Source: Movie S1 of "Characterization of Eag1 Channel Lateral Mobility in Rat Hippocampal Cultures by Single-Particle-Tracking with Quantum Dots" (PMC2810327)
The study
The authors label endogenous Eag1 (Kv10.1) voltage-gated potassium channels on living cultured rat hippocampal neurons (E18 Wistar, 10 days in vitro) and follow them by single-particle tracking, comparing synaptic and extrasynaptic membrane.

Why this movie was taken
It is the basic example recording, apparently without drug treatment (none is mentioned). Red: quantum dots (QD 605 on Fab fragments) bound to an antibody against an extracellular part of Eag1; single quantum dots blink, so a signal can vanish briefly and return. Green: presynaptic terminals (boutons) loaded with FM4-64 dye during stimulation, shown in false colour. The neurite itself is not stained. Recordings were made on thin distal neurites, widefield fluorescence, 63x oil objective, room temperature. One small panel; 900 continuous images at 10 per second (95 ms exposure), about 90 s. Many frames in the file are repeats. No printed clock; scale not given. Whether green was imaged throughout or overlaid as a still is not stated.

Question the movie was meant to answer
What do the labelled Eag1 channels do over time at the neuronal surface, and where are they relative to the presynaptic terminals?

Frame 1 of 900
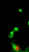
The neurons keep Eag1, a tetrameric voltage-gated potassium channel, in the plasma membrane of their thin distal neurites, where depolarisation opens it and the outward potassium current opposes further excitation. Membrane channels can diffuse laterally, unless scaffolds, cytoskeleton or crowding hold them, so the number of channels near a release site can change without new synthesis or insertion. Following quantum dots bound to Eag1's extracellular face probes this: do the channels roam, stay confined, or pass between synaptic and extrasynaptic membrane?

The boutons took up FM4-64 into recycling synaptic vesicles during stimulation, so these terminals were release-competent. Several appear as separate spots or a short connected chain, probably varicosities strung along axons, though the neurite itself is unstained.

At the start, the one clear Eag1 signal lies against a bouton, partly overlapping its edge, while the other terminals carry no obvious label. This fits a channel at or just beside a synapse, but diffraction blur cannot separate those positions, or presynaptic from postsynaptic membrane. Unlabelled boutons may still contain Eag1, since sparse labelling and blinking reveal only a few channels. One frame cannot show whether this channel is mobile or held.

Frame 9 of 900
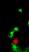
The labelled Eag1 channel is mobile, leaving the bouton's edge within about 0.8 s. The quantum dot first shifts along the bouton while still overlapping it, then makes a larger move into the FM4-64-free gap before the next terminals in the chain. That intermediate position favours one travelling channel over one dot blinking off as another lights up, although blinking is not ruled out.

Thermally driven lateral diffusion in the membrane is the likeliest cause, since the label sits on the channel's outer face and nothing visibly holds it here. A motor-driven endosome carrying an internalised dot remains possible, as one short run cannot separate random from directed movement.

The channel probably now lies in extrasynaptic membrane, so contact with a release-competent terminal did not anchor it, at least not lastingly. The boutons look unchanged, but if FM4-64 is a still overlay, that says nothing about their behaviour.

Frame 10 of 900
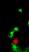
The Eag1 channel shows no movement over this 0.1 s: its quantum dot stays in the gap between the FM4-64-loaded terminals, probably in extrasynaptic membrane. This is not evidence that a scaffold or the cytoskeleton has caught it. The whole image appears unchanged, and many frames in this file are repeats, so this is probably the same exposure shown again. A freely diffusing channel would normally show at least a little positional jitter between separate exposures.

The interval therefore neither supports nor weakens lateral diffusion as the cause of the earlier departure from the bouton. Repeats also make the exact timing of that departure less certain. A real pause would need the channel to stay here through several clearly distinct exposures.

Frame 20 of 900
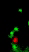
The Eag1 channel makes a brief return trip. From the gap it moves to the near end of the connected bouton chain, where its quantum dot partly overlaps FM4-64 signal by about 0.2 s. It stays at that edge for most of this 1 s interval, shifting by only about a quarter of the blurred spot width over its last 0.6 s there, then drops back into the gap at the very end, close to where it began.

This reversal strengthens the case for lateral diffusion, which has no preferred direction, and weakens sustained motor-driven transport, although motor cargo can also reverse. On a neurite this thin, the channel is probably limited largely to moving back and forth along the membrane tube.

The stay of roughly 0.8 s could be a weak, short-lived interaction with synaptic scaffold or crowding. Its dot changes slightly in position and brightness throughout, so it is not one repeated exposure, but diffusion alone can produce such a pause. Contact with this release-competent terminal again did not hold the channel, and blur leaves open whether it entered synaptic membrane or only skirted it.

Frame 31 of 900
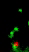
The labelled Eag1 channel crosses from the gap back to the bouton on the side away from the connected chain, apparently the terminal it left at the start. For most of this 1.1 s it only jitters in FM4-64-free membrane, with small shifts both ways. It then moves toward the bouton over the last few tenths of a second, until its quantum dot overlaps the terminal's edge.

Small reversals followed by a larger displacement are what a random walk in the membrane produces, so no active pull toward the synapse is needed. The slow spell lay outside any visible release-competent terminal, so synaptic scaffold is not required to explain such pauses. Local crowding or cytoskeletal barriers might contribute, but chance alone could suffice.

Within about 3 s, one channel has thus approached terminals on both sides of this gap, suggesting that neighbouring sites can share mobile channels. The overlap still cannot prove synaptic entry, or show whether the channel will stay.

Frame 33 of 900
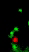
The Eag1 channel leaves the bouton again almost at once: within about 0.1 s its quantum dot is back in the FM4-64-free gap, close to the near end of the connected chain, and it shows no clear further move in the next frame, which may be a repeat. This third contact with a terminal's edge was therefore also transient, so any binding to synaptic scaffold there was weak or absent.

The step is nearly as long as the blurred spot is wide, probably a few tenths of a micrometre. Membrane diffusion can produce such a jump, whereas typical motor transport, at around 1 µm/s, would probably cover less in that time. Repeated frames and the missing scale make this only a rough argument. No intermediate position is visible, so one dot blinking off as a neighbour lights up remains possible, though the earlier continuous excursions favour one mobile channel.

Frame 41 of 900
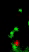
The Eag1 channel returns to the bouton it left less than a second ago, its fourth approach to a terminal's edge. For most of this 0.8 s interval it stays in FM4-64-free membrane, first shifting slightly sideways near the chain and then edging back toward the bouton. The larger move comes only in the last 0.2 s or so, until its quantum dot partly overlaps the terminal's flank. Repeated visits do not require attraction: a molecule diffusing along a narrow tube keeps recrossing the same short stretch, so it should meet the same terminal many times. Weak, reversible binding there is still possible, and would show up as visits longer than the pauses in the gap.

The path also has a sideways component, and the channel ends beside the bouton rather than over its centre. This is close to the line it followed when it first left, so its membrane probably curves past the terminal's flank; movement around the neurite's circumference could add to the shift, and without a membrane stain these cannot be separated. The position fits perisynaptic membrane, but blur still leaves synaptic entry unproven.

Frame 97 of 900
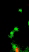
The Eag1 channel now lingers around one terminal, after one brief slip back to the gap's edge in the first 0.2 s. For most of these 5.6 s its quantum dot goes back and forth along the bouton's flank, reaching the side away from the chain several times and returning to the flank between them. It stays at the outer position for almost 1 s near the end, comes back to the flank for a moment and is out again by the last frame, overlapping the bouton's edge and the fainter FM4-64 signal beyond it.

This shuttling fits lateral diffusion within a small patch of synaptic or perisynaptic membrane: the channel is mobile but stays local. Its positions scatter along one straight line beside the bouton, with sideways spread of only about a tenth of the blurred spot width, which suggests a thin neurite running past the terminal rather than movement over the bouton's whole surface. Crowding, a cytoskeletal fence or weak scaffold binding could slow its escape, and the longer stay modestly revives the reversible binding that the brief visits had argued against. Chance recrossing on a thin neurite remains possible.

The similar outer positions might suggest a favoured site, but the field's edge cuts off the dot there, hiding any movement farther out. The label vanishes for about 0.4 s early on and returns at the same flank, as quantum dot blinking would do. Blur still leaves synaptic entry unproven.

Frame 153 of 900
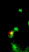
The Eag1 channel escapes the terminal where it had lingered and now explores the connected chain, so whatever slowed it there was temporary. It first moves back from the bouton's outer edge to its flank, where it stays for about 0.5 s. It then crosses the gap within about 1 s, with one small step backward on the way, and reaches a bouton inside the chain, farther than its earlier visits to the near end. The crossing is seen at several intermediate positions, so one channel can probably visit successive release sites, and the backward step fits lateral diffusion better than steady transport.

Over the next 3.7 s it stays around this bouton, shifting from one flank to the other and ending over much of its FM4-64 signal. This again suggests mobility within a local patch, through crowding, weak binding or chance; movement around the membrane's circumference could explain the change of side.

The label fades and disappears twice midway, each time for a few tenths of a second, and returns within the same part of the chain. This fits quantum dot blinking, and so a single dot, rather than channel internalisation, but identity across the dark gaps is inferred.

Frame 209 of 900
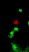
The Eag1 channel leaves the bouton inside the chain and roams the FM4-64-free membrane beyond the chain's end bouton, toward the isolated terminal. For about 2 s it moves mainly over the inner bouton, drifting to the chain's near edge and then, in one larger move, back across the bouton toward its junction with the end bouton. It next passes the end bouton within about 0.2 s, a displacement of nearly two blurred spot widths, and soon reaches open membrane. It then returns to the end bouton's edge for less than 1 s, moves out again and comes partway back.

These reversals fit lateral diffusion better than steady transport. The outward visits end at nearly the same place, suggesting that an unstained neurite continues here and guides the channel, although beside the end bouton its positions spread sideways by most of a spot width.

Typical displacements over 0.2 s are about one and a half times larger beyond the end bouton than around the inner one. This is at most weak support for slower movement near release sites, through crowding or binding: large moves also began at the inner bouton, chance could produce the difference, and the earlier slow spell was in open membrane. The late dimming is probably quantum dot blinking or defocus, not channel loss.

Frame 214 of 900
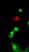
The Eag1 channel moves farther from the chain, past the middle of the FM4-64-free gap and now nearer the isolated terminal ahead. Over this 0.5 s its quantum dot first shifts slightly sideways, by little more than localisation error, then jumps outward by just under its own blurred width in about 0.1 s. The last position is probably a repeated exposure, so it does not show a pause.

A negligible shift followed by a large step is expected for lateral diffusion in extrasynaptic membrane, where crowding is probably low, but one step cannot establish a direction. The move again lies roughly along the line between the two terminals, supporting an unstained neurite there. The channel has not contacted the isolated terminal, so it could still turn back.

The dot brightens again as it moves, which supports the earlier reading that its dimming was blinking or defocus rather than channel loss.

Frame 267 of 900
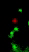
The Eag1 channel approaches the isolated terminal ahead but is not held there, and spends almost all of these 5.3 s in FM4-64-free, probably extrasynaptic membrane. It first swings outward, back and outward again within about 1.3 s. At about 1.5 s its quantum dot, now very dim, appears to touch the bouton's near edge, then goes dark; about 0.4 s after that dim contact it is bright again well short of the bouton. For the next 3 s it hovers there, making small moves about two blurred spot widths from the bouton's centre. It then falls back by more than a spot width within about 0.2 s, and ends nearer the connected chain.

Reversals with no lasting contact suit lateral diffusion and need no synaptic attraction or repulsion. The slow spell, away from visible release-competent terminals, weakens my suggestion that slow movement marks release sites; cytoskeletal fences, crowding or chance could produce it anywhere.

While hovering, the channel lies clearly to one side of the straight line between the terminals, so the earlier inference of a neurite directly joining them looks too strong: the membrane may curve, or the isolated bouton may belong to another neurite. The dot's dimming, dark moment and recovery nearby are again probably blinking or defocus.

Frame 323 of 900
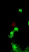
The Eag1 channel explores three parts of the FM4-64-free membrane in 5.6 s and briefly meets the chain's end bouton. It starts in mid-gap, with one quick excursion toward the isolated bouton and back. Its quantum dot goes dark for a few tenths of a second and returns close to where it vanished. The channel then moves out to about one and a half blurred spot widths from the isolated bouton's centre, without clear contact, and falls back. Within about 0.2 s it shifts well to one side of its earlier path. It stays on that side for about 1.8 s with small moves, through a second dark spell, before returning to mid-gap. It next crosses to the end bouton, briefly overlapping its FM4-64 signal on the side facing the inner bouton. After a third dark spell a dim dot reappears just beyond this bouton.

Reversals, with large and small displacements mixed, fit lateral diffusion with no lasting capture at the end bouton. Another slow spell in open membrane further weakens the link between slowing and release sites.

The sideways position lies about a spot width off the earlier path and far exceeds localisation error, so the neurite here is broad or curved, or has a side branch. This corrects my frame 209 suggestion of a single guiding neurite.

The dark spells fit blinking. Because the sideways shift was not resolved, a second dot is possible, though less likely. The final dimness does not imply internalisation.

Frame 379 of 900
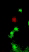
The Eag1 channel clearly overlaps the isolated bouton for the first time, then leaves again without being captured. It first goes back and forth in the gap, crosses most of it within 1 s, and stays for about 2 s just short of the bouton, making small moves. After a dark spell of a few tenths of a second it reappears at the bouton's flank, and about 0.6 s later lies over its FM4-64 signal, where it stays for some 0.6 s. Within another 0.9 s it is back in mid-gap, more than two blurred spot widths away.

This is a clear overlap with a release-competent terminal, unlike the dim touch at this bouton earlier, and it suggests the channel can enter synaptic membrane and exit within a second or so, though blur still permits passage above or beside it. Any binding there was brief. Slow spells and long displacements again alternate, as expected for lateral diffusion, possibly with local obstacles.

The visit makes it more likely that this bouton shares or contacts the channel's neurite, weakening my frame 267 suggestion of a separate one. The label's recovered brightness supports blinking or defocus, not internalisation, as the cause of its earlier dimness.

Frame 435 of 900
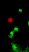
The Eag1 channel makes a second clear visit to the isolated bouton, then moves into the FM4-64-free, probably extrasynaptic membrane to one side of the gap, where it had been at about 29–31 s. It stays in mid-gap for most of the first second, then moves outward quickly, and by about 1.6 s its quantum dot overlaps the bouton's near edge. Within 0.6 s of that it is well over two blurred spot widths away, so this contact did not hold it either. The repeat visit makes a continuous membrane path to this bouton more likely.

For the remaining 3.4 s it moves back and forth on the side, ending farther out. Reversals and mixed step sizes again suit lateral diffusion.

Its positions there fall along one slanting line, with scatter across the line of only about a tenth of a spot width, and the earlier visit followed nearly the same line. A thin side branch, or another neurite in contact, therefore explains this better than the circumference of one broad neurite. A channel entering and leaving such a branch would need no anchor to linger. A second, alternately blinking dot is less likely but not excluded. The dimming before the last move fits blinking or defocus, since brightness recovers.

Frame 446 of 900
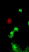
The Eag1 channel stays local in FM4-64-free, probably extrasynaptic membrane, well to the side of the line between the isolated bouton and the chain. Over 1.1 s its quantum dot shifts sideways, returns and shifts again, ending only about a quarter of a blurred spot width away, with a slight displacement toward the chain that is close to localisation error.

Repeated frames alone cannot explain this slow spell, because the dot's changing brightness and position mark several distinct exposures. Its distance from any visible release-competent terminal again shows that slowing does not require one. A cytoskeletal fence, crowding or binding to a non-synaptic partner could hold the channel briefly, but so short a spell can also arise by chance during free diffusion.

The channel's stay on this side makes real membrane there more likely, such as a bend or branch. The mid-interval dimming with partial recovery fits blinking or defocus.

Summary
Eag1 channels in thin distal neurites let potassium out during depolarisation. Lateral movement in the membrane could change how many lie near each release site without synthesis or insertion. In cerebellum, Eag1 is enriched in presynaptic terminals and limits their calcium influx during repetitive firing (PMC5358448). The label followed here appears to be one blinking quantum dot, so this is probably one channel's history.

The channel started at a bouton's edge and left within 0.8 s. It shuttled across the neighbouring gap until about 4 s, then went back and forth beside that bouton until about 10.5 s. It crossed the gap and was inside the connected chain by about 11.5 s. By 18 s it had passed the chain's end into FM4-64-free membrane, where it repeatedly reversed. It clearly visited the isolated bouton at about 36–37 s and again at about 39.5 s, and twice entered a line of membrane to one side of the gap (about 29–31 s and 40–44.5 s). After the last note it kept roaming: it revisited the isolated bouton and passed to its far side, stayed about 3.5 s at the chain's end bouton from 63 s, returned through the chain and at about 77 s touched the bouton where it began. The label faded at the end bouton just after 84 s and did not recover beyond a few faint flickers, which fits lasting blinking or bleaching but could also be loss or movement out of focus.

Reversals, mixed step sizes and slow spells are best explained by lateral diffusion, perhaps with temporary obstacles. Occasional active transport and swapping between dots are not excluded.

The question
The movie answers the question partly. The labelled channel is mobile and alternates between positions overlapping release-competent terminals (frames 1, 31, 153 and the two visits before frames 379 and 435) and FM4-64-free, probably extrasynaptic membrane (frames 267 and 446). No terminal held it lastingly, although it stayed for several seconds around some of them.

Its typical 0.2 s displacement was about 0.4 of the blurred spot width both near boutons and away from them, so this track gives no clear sign that release sites slow the channel. One track cannot settle this for Eag1 in general. Overlap does not prove synaptic entry: diffraction blur hides whether the channel was in, beside or above a synapse, and on which side. FM4-64 signal varied by less than 1% when the dot was elsewhere, so it is probably a still overlay and says nothing about vesicle release during the recording.

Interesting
1. The channel had slow spells both around terminals and in open membrane. Up to 44.5 s, the slowest spell was no slower than reshuffling its own steps would often produce, although fast and slow steps bunched together more than in reshuffled tracks. Cytoskeletal fences or non-synaptic partners might hold it briefly. Confidence in bunching is moderate, but low for its cause. Compare many tracks with simulated free diffusion on the real neurite shape, then disrupt actin or remove Eag1's intracellular binding domains.

2. The channel's path maps a membrane that the dye does not show: a narrow line past the first bouton, and in the last gap a slanting side line used on two separate visits with little scatter across it. This suggests a thin side branch or a crossing neurite in contact; in the companion movie, label paths follow neurites visible by transmitted light. Confidence in the side line is fairly high, moderate for a branch. A membrane stain or electron microscopy of the same site would show the surface available, and two-colour dots would test for a second labelled channel. A second dot does appear at the field's edge late on, while the main dot is also visible.

3. One channel probably contacted boutons in at least four places within about 90 s, so nearby release sites might draw on a shared mobile pool. Confidence is moderate for contact and low for any functional effect. Super-resolution tracking with presynaptic and postsynaptic markers could test entry; immobilising surface Eag1 by antibody crosslinking while recording presynaptic calcium or release could test function, with controls for channel block.

